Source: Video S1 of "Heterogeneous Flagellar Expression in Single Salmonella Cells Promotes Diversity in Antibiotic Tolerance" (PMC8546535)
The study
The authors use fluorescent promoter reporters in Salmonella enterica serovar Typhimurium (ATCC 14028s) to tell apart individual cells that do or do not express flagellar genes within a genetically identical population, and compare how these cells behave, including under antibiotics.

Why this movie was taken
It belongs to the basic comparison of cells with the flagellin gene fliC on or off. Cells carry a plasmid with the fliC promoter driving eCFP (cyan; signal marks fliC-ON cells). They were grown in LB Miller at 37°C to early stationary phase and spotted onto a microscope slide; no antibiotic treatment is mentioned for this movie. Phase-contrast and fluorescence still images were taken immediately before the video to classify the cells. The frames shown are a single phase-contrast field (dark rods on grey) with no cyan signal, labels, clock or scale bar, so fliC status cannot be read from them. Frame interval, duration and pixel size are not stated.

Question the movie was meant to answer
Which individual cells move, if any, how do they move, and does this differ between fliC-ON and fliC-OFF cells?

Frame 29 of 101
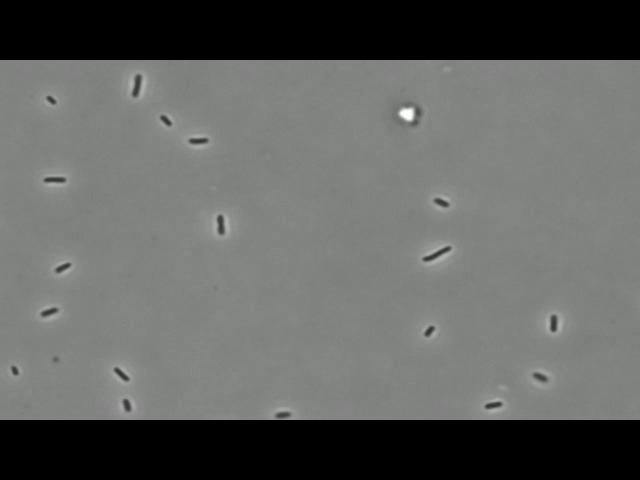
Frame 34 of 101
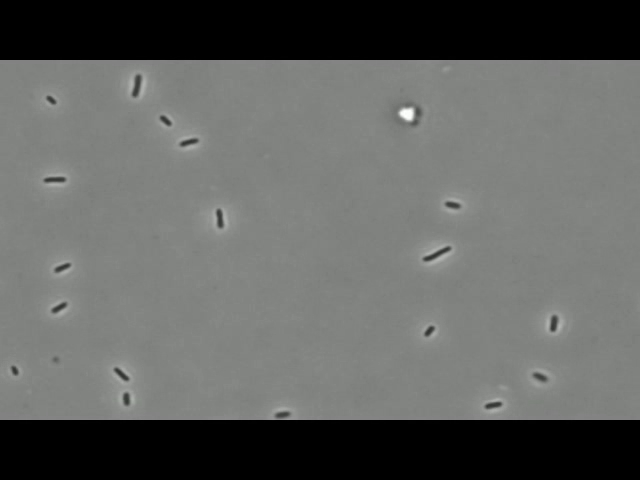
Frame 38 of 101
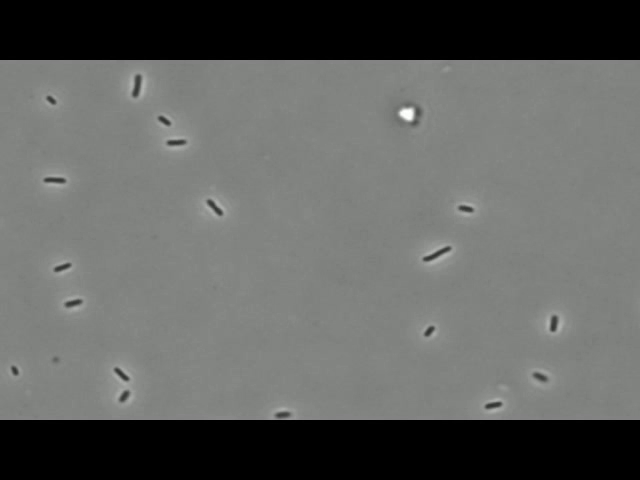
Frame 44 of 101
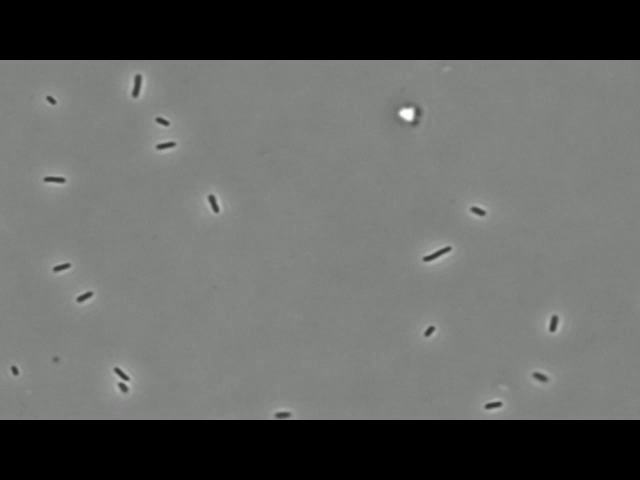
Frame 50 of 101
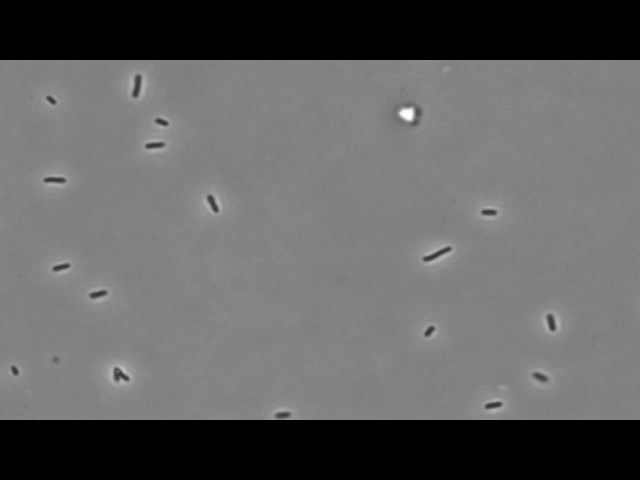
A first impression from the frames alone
The shortest swimmer swings several times more widely, yet at a similar cadence and nearly the same speed. Seen, by eye: the three smooth swimmers tilt roughly 10-25° in total about once every 10 frames, or about once per body length travelled. The lower-edge cell swings by tens of degrees, with turning points near frames 45, 55 and 64 that are also about 10 frames apart. It still advances only slightly more slowly than the others between frames 44 and 70. The longer swimmers tilt least. Established: the body counter-rotates against the bundle, an off-axis bundle makes the body precess, and rotational drag falls steeply with length. Inference: the wide swing may be ordinary body rotation at a large cone angle, from few filaments or one side-mounted bundle on a short body, not repeated tumbling. That it costs so little speed is the surprising part. Some swings overlap contact with a neighbour, and only one such cell is present.

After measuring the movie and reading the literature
Smallest swimmer lurches widely, without the others' rhythm
In one movie, three Salmonella cells swim with a small wobble while a fourth, slightly shorter one swings about twice as far, without a rhythm that could be established and more slowly overall, which looks more like ordinary unsteady swimming than one large steady wobble.

What cannot be tested comes first: flagella are invisible, the movie has no clock, and only 1 of 4 swimmers behaves this way. Cause is therefore inference.

Three swimmers rock by a median of 15-18 degrees as they advance. In frames 44-70 one sine explains 95-98% of their angle change, though over the whole film one of the three also has a long gap in its rhythm. Their steps rise and fall together although they head different ways, so the frame interval is uneven, and I timed events by their shared progress.

The fourth cell, from the lower edge, does swing more widely: a median of 35-40 degrees when all cells are measured by the same rule, about twice the others rather than several times. The excess remains when contact with the neighbour, or the two largest turns, are left out. It points more than 45 degrees off its path in 16% of frames, never seen in the other three, and is end-on at frames 71, 72 and 74.

The similar cadence is not established. The turning points at 45, 55 and 64 exist, but they make two cycles, and an equal threshold adds a peak at 51. No sine beats shuffled turns (p=0.27). On this cell's own noise, a planted wobble of 35 degrees would have been found 77% of the time and of 60 degrees 99%; a normal-sized one usually would be missed. Nor is speed spared overall: it matches two others in frames 44-70 but is 65-75% of theirs across its track. It alone has slow stretches, a fifth of the time. Length explains little: it is about 9% shorter than the next swimmer.

My best reading, about 55%, is unsteady swimming on a poorly aligned bundle, with one or two tumble-like turns. The slowest stretches lie around frame 37 and frames 70-75, and the largest heading change of any swimmer is centred near frame 75. Against it: the first turn hardly changes heading, the speed-angle link is not significant, frames are missing near both turns, and wide swinging continues between them. Large body rotation, undersampled by the camera, stays at about 20%.

The source paper's figure for this experiment scores cells only as motile or not (text). Off-axis bundles making Salmonella wobble, a twofold wider wobble without a good bundle in simulation, freer turning in short cells, and speed insensitive to flagellar number are in print. Nothing firm is left as new.

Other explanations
(a) First reader's: large-cone body rotation from an oblique or side-mounted bundle, about 20%. For: wide swing persists outside contact and outside the two turns (SD 20-22 deg); 45/55/64 spacing; end-on views. Against: no period in 63 points although a planted 35 deg wobble is found 77% of the time and 60 deg 99%. Rotation undersampled by the camera would escape this test; not excluded.
(b) Short length as main cause, about 5%. For: LE is shortest. Against: ~9% shorter than Q; if drag goes as length cubed (established approximation) ~1.3-fold, against ~2-fold in swing; no monotone trend in the other 3. Four cells cannot test a length rule.
(c) Contact with neighbour, about 5% as main cause. Cells overlap in projection, consistent with different heights; neighbour unmoved afterwards (0.2 px, 0.1 deg); LE angle SD is the same without overlap frames.
(d) Brownian turning of a short cell near or above the surface, about 10% as main source of the irregular part. A non-swimming cell of similar length turns 2.1 deg per step, LE 11.2, but that cell may be surface-bound and the time unit is unknown, so not decisive.
(e) Duplicated/dropped frames, about 5%: explain part of the 37-38 jump and disturb cadence, but cannot give LE alone a wide amplitude.

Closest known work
Nearest: PMC6126814 (opened, passages): Salmonella; bundle pushes the body off axis and causes wobble; unstable bundles lower speed and straightness. Same organism and mechanism; differs in using hook mutants and population averages.
PMC7940165 (opened, passages): simulated long peritrichous cells; mean wobble 21 deg with one or two bundles, 42 deg and more variable otherwise. Same twofold contrast; differs as simulation, and it says shorter E. coli bodies wobble less, opposite to a length rule.
PMC5435708 (opened, passages): E. coli lengths; shortest cells turn almost uniformly, longer ones are restricted; cites wobbly swimming from poor bundling. Differs: tumble angles, wobble filtered out, far larger length range.
PMC12173490 (opened, passages): speed nearly independent of flagellar number in simulation and experiment.
PMC3917375 queried, no match. PMC8291660 abstract only.
Left as new: nothing firm; one cell's combination of large swing and brief normal speed.

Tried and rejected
Wrong tracking seeds corrected. Frame number as time axis rejected for duplicates and shared jitter. Unequal peak thresholds (LE 20, others 5 deg) inflated my first LE swing and were replaced. The easy injection test was replaced by one on LE's own noise. Turning rate against step size: rho 0.31 per frame, 0.13 (p=0.32) per clock unit, so timing. Off-path angle against speed: not significant. LE 'fit' in 75-101 is a trend with absurd 282 deg amplitude. fliC status unsettled.

